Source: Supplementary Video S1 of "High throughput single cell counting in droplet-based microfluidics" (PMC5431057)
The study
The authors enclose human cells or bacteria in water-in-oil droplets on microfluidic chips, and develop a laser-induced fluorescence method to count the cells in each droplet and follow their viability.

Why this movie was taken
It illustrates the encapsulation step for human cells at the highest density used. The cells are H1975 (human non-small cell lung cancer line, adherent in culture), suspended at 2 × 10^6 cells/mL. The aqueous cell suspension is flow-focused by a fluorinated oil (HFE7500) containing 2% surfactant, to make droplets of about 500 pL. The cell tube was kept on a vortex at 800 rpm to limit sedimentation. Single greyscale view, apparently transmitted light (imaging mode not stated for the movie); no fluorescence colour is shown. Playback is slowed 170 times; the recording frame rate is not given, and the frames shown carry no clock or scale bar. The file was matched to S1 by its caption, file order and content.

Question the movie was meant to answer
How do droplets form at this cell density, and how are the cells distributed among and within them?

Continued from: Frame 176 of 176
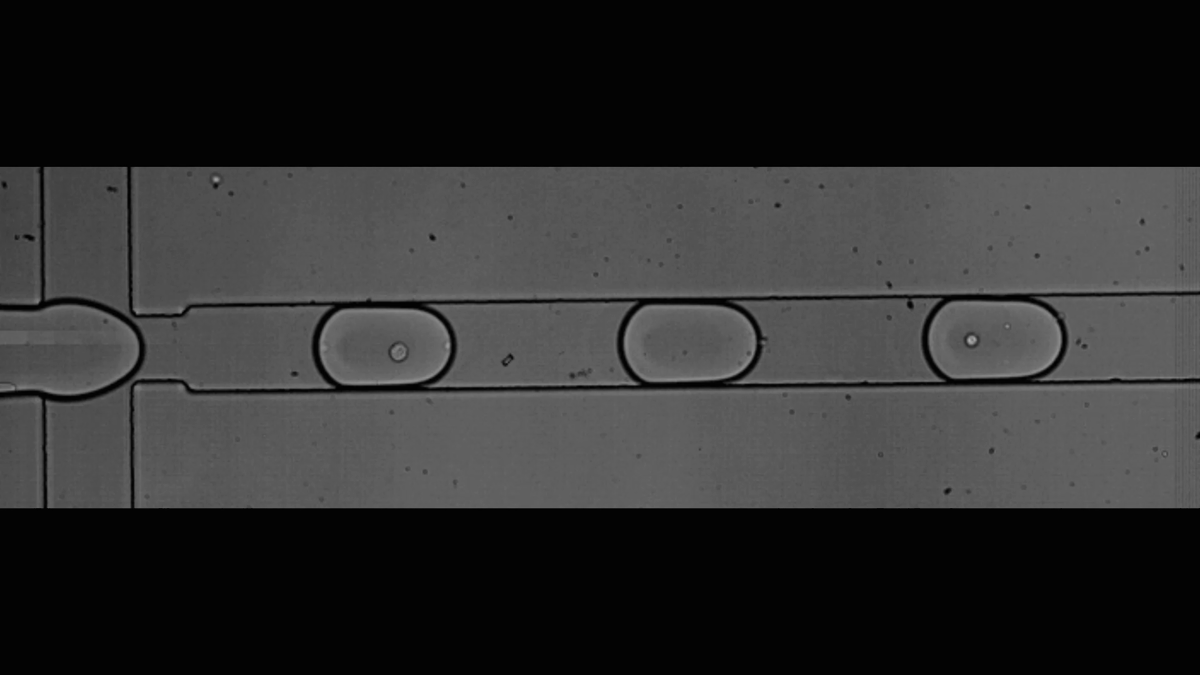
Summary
H1975 cells in suspension are partitioned by oil flow. The aqueous finger fills the junction slowly; oil, probably building up behind the obstruction, then drives it into the outlet, necks it and cuts it. New droplets were seen by frames 8, 32, 58, 86, 112, 136 and 164, about every 26 frames. Because many frames repeat, this is only about nine distinct images per cycle; without a recording rate, it cannot be converted to real time. Droplets kept similar size, speed and spacing and none visibly fused, consistent with surfactant-stabilised interfaces.

Cells arrived less regularly. The opening droplets held none, two and none, and the next was empty. Single cells were enclosed by frames 32, 58, 86 and 112. The seventh cell missed the break at 136, leaving an empty droplet, and was sealed alone by 164. Cells crossing the neck late ended in the rear; earlier arrivals lay farther forward. All then shifted to some degree: the fifth moved forward off the midline, the seventh quickly backward, the third, fourth and sixth slowly backward, and the pair drifted about 12% farther apart. Internal circulation probably moves them. Small bodies left near breaks were probably oil-borne satellites; several reappeared ahead of a droplet after sliding along its flank.

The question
Partly answered. The movie shows droplet formation clearly: refilling (frame 146), extension into a tapered thread (50), and the outcome of pinch-off (86). Cells are distributed unevenly among similar droplets: ten contained seven clear cells, as four empty, five singles and one pair. This is compatible with random arrival around the expected mean of one, but too few to establish Poisson loading or exclude sedimentation or clumping losses. Within droplets, the pair stays separate (1), while singles first occupy rear, middle or front positions (58, 86, 164) and then move, as the seventh does by 176. Overlapping or out-of-focus cells could be missed, and viability cannot be judged.

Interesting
1. Cells crossing the neck late briefly move nearly twice as fast as the tip (frames 32, 58, 106–112). This could expose them to stretching or shear. The acceleration is fairly certain; any injury is speculation. Faster imaging of cell shape, with membrane-integrity and calcium dyes before and after encapsulation, would test it.

2. Enclosed cells and debris move as if on circulation loops. The fifth cell advances off the midline and turns inward near the front; a fine speck beside the sixth cell advances, turns inward and comes back (112–176); cells near the midline slip back, the seventh about twelve times faster than the sixth. Small bodies on the droplet flank move up to about 1.4–1.5 times as fast as the droplet, so oil in the corners may drive the loops. Circulation could alter cell–cell contact and when each cell crosses a detection laser. Movement is clear, its cause only probable. Tracer beads and depth-resolved tracking at several flow rates would test it.

3. The seventh cell's outline is about 30–50% wider than those of the other cells, and its centre is paler (164–176). This could reflect cell-cycle stage, swelling or natural size variation, and focal depth could contribute. The difference is clear, its cause is not; focal stacks combined with DNA-content and volume measurements would separate these explanations.

